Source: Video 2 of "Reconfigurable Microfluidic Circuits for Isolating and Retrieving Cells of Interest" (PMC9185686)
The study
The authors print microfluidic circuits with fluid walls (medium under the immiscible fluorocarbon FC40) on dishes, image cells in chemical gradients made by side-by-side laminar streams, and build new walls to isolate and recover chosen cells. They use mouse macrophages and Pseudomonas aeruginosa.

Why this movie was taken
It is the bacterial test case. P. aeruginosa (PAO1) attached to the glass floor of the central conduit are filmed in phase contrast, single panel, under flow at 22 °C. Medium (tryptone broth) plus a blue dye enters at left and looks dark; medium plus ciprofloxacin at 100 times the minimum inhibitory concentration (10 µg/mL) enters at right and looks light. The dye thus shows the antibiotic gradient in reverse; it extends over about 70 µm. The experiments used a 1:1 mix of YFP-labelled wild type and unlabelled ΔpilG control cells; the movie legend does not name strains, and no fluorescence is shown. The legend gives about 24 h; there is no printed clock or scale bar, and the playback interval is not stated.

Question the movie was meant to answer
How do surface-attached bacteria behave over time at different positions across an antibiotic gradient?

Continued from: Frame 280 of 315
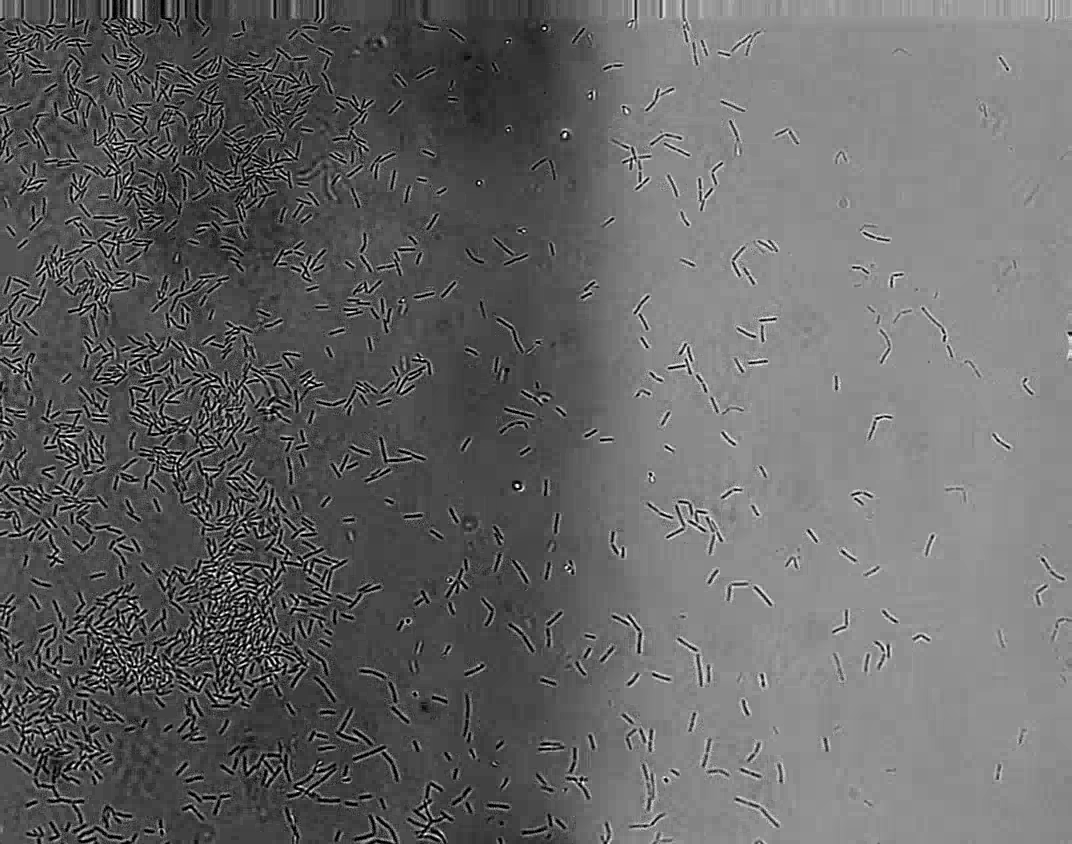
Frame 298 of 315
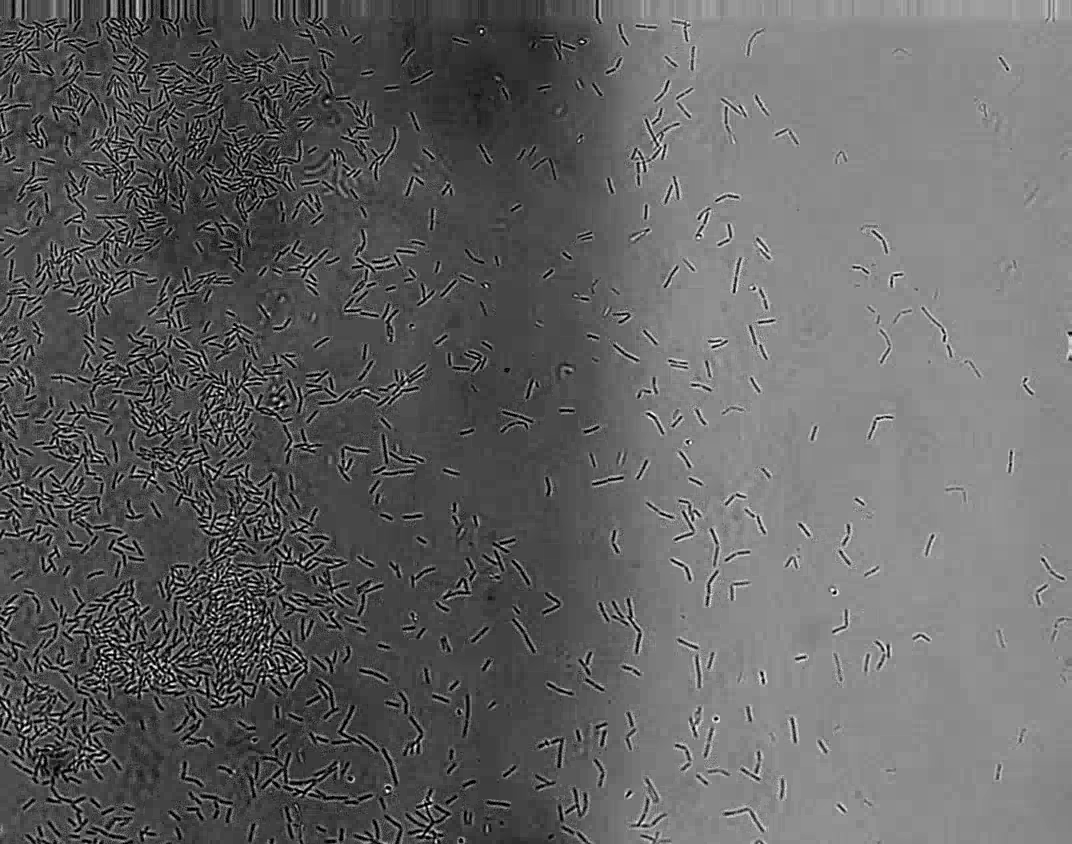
The ciprofloxacin rim still collects active bacteria, but its groups keep coming apart, so most contacts there remain reversible. The zigzag I described as holding together has now divided into a smaller branched group and separate rods, and the interface chain has broken up. The former cross-shaped group is recast into an elongated branched cluster nearby. Rim cells that shift still go mainly drugward, 28 against 4, so pilus-driven crawling keeps feeding this turnover.

In the dyed zone, the long bent chain that had gained a pale rod shifts and changes shape, then disappears within a few views. A curved pair close by stays fixed, so immobility varies from cell to cell at similar dose. Nearer the colony, rods gather into a folded group that persists, while flank clusters fill in and lengthen, consistent with twitching and continued growth.

Deep in drug, the travelling doublet bends around the pale resident, leaves it and joins the end of another stationary rod. A second doublet creeps two to three rod lengths back toward the rim and then seems to stand upright, so not all movement is drugward. Most other residents neither move nor elongate, which still favours lasting arrest.

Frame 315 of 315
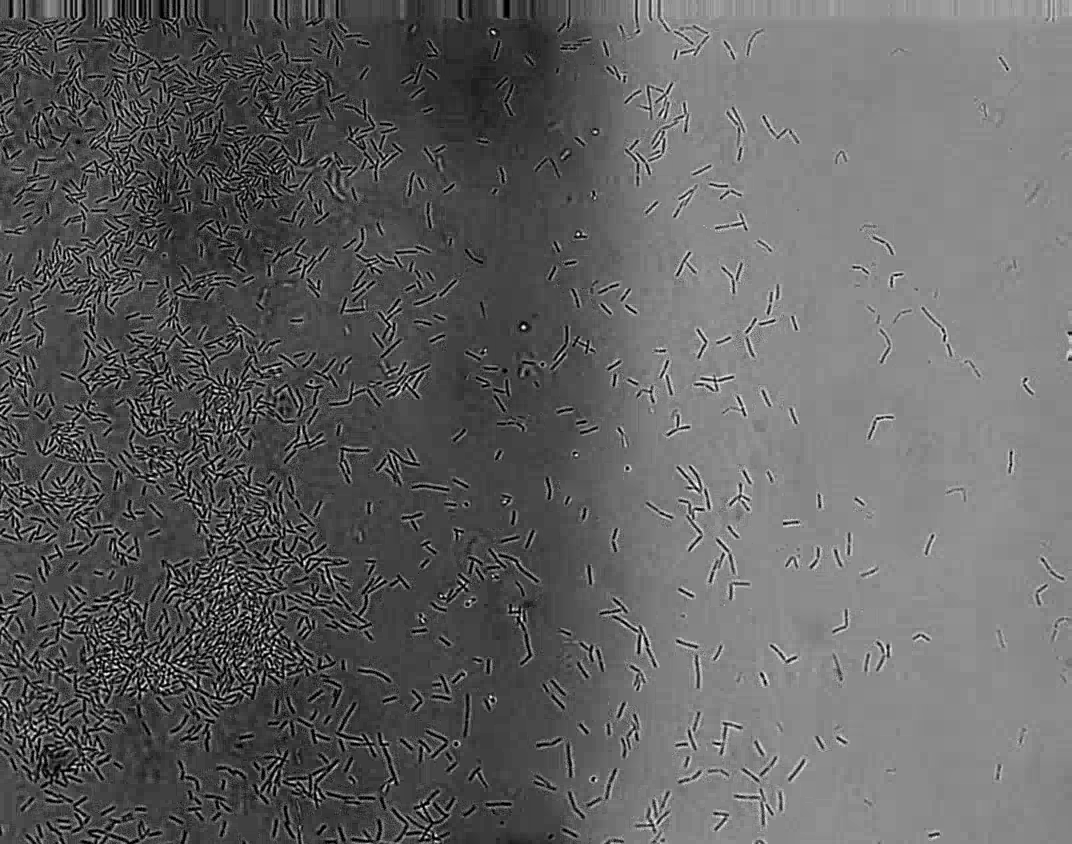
The boundary population keeps supplying crawling cells to the ciprofloxacin rim. A long doublet lying across the streams advances drugward in small, steady steps, more than its own length, and crosses the interface to join a rim group. Such gradual cross-stream travel is hard to explain by flow along the interface. Another doublet pulls out of the branched group beside the colony and moves toward the drug. Near the boundary, 74 shifts go drugward against 28 back.

In the dyed zone, one long doublet kinks as a neighbour joins, then small rods gather at its end. The curved pair I called fixed appears to lose a partner. Rim groups have largely been recast again, while the drug-free colony fills in slightly.

Deep residents still neither grow nor move, although a few newcomers beside them turn and regroup. Over the whole movie, growth dominates far from the drug, biased drugward crawling near the boundary, and arrest of residents deep inside. This fits reported suicidal chemotaxis (PMC9734745), but without strain labels or viability tests it proves neither PilG-dependent steering nor death.

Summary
Each attached *P. aeruginosa* cell receives a ciprofloxacin dose set by where it sits between two laminar streams, and by how long it has been there. Times assume evenly spaced frames over 24 h. At the start, rods are common in the drug-free stream and sparse elsewhere. The drug-free colony rearranges, then clearly thickens by about frames 114–168 (9–13 h), and is dense with a spreading flank by frames 263–315 (20–24 h). That fits growth and division with twitching.

Near the interface, cells pivot, seem to stand on one pole and, from the first frames, creep drugward. Active cells gather in the drug rim, which goes from about 30 to nearly 150 rods and groups while the strip before it stays sparse until about frame 200. Few appear there without a neighbour, so crawling supplies most and attachment from the flow little. Deeper in drug, most long-term residents keep their length and place, consistent with arrest after gyrase and topoisomerase damage, but a few newcomers keep moving among them. The interface wandered (frames 55–59, 115, 280), so dose there fluctuated.

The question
The movie largely answers the question. It shows accumulation far from the drug (frames 1, 128, 263 and 315), biased crawling near the boundary and lasting arrest of residents deep in the drug. Of the boundary rods that could be followed and moved about a body length or more, 230 of 277 ended up drugward, with a clear majority in every fifth of the movie. Fourteen tracks crossed the interface toward the drug and one crossed back. In the drug-free interior the same tracking gave almost no preference (690 drugward, 626 away). Flow runs along the interface, so it explains the common downstream drift but not this bias.

It does not show what the cells sense. The dye gradient runs opposite to the drug, and the crowded colony could set up gradients of nutrients or products. Related experiments with controls support a direct response to antibiotic, reduced in ΔpilG, and found that migrated cells could not form colonies (PMC9734745). Here, without strain identity or a viability test, neither PilG-dependent steering nor death is established.

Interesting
1. Drug-side rods show no clear filamentation. Residents deepest in the drug kept the same length from frame 27 to the end, although doublets and chains are common at the rim. Quinolones can also inhibit RNA synthesis (PMC8658791), which at very high dose might prevent elongation; rim cells may instead fail to separate. I am confident about the absence, but unsure of the cause. Test with an SOS reporter, a membrane dye and lower doses.

2. Residents and newcomers behave differently at the same dose. One doublet, followed with short gaps, moved among the deep drug-side groups from about frame 98 to 298 (15 h) while cells beside it never moved. In other devices, migrating cells also stayed motile far above the inhibitory dose (PMC9734745). Residents may be dead or held by whole-body adhesion, newcomers alive and held by one pole. The contrast is clear, the mechanism a guess. Test with viability dyes, flow-detachment assays and pilus mutants.

3. A sparse strip in drug-poor medium, with denser cells on both sides, narrows as the colony's flank approaches the interface. Low dose may stop growth there while crawling cells pass through and slow in the drug; the later filling could be adaptation or spread from a crowded source. The strip and its narrowing are fairly certain. Test with lineage tracking, a drug-free control with dye and MIC measurements on recovered cells.

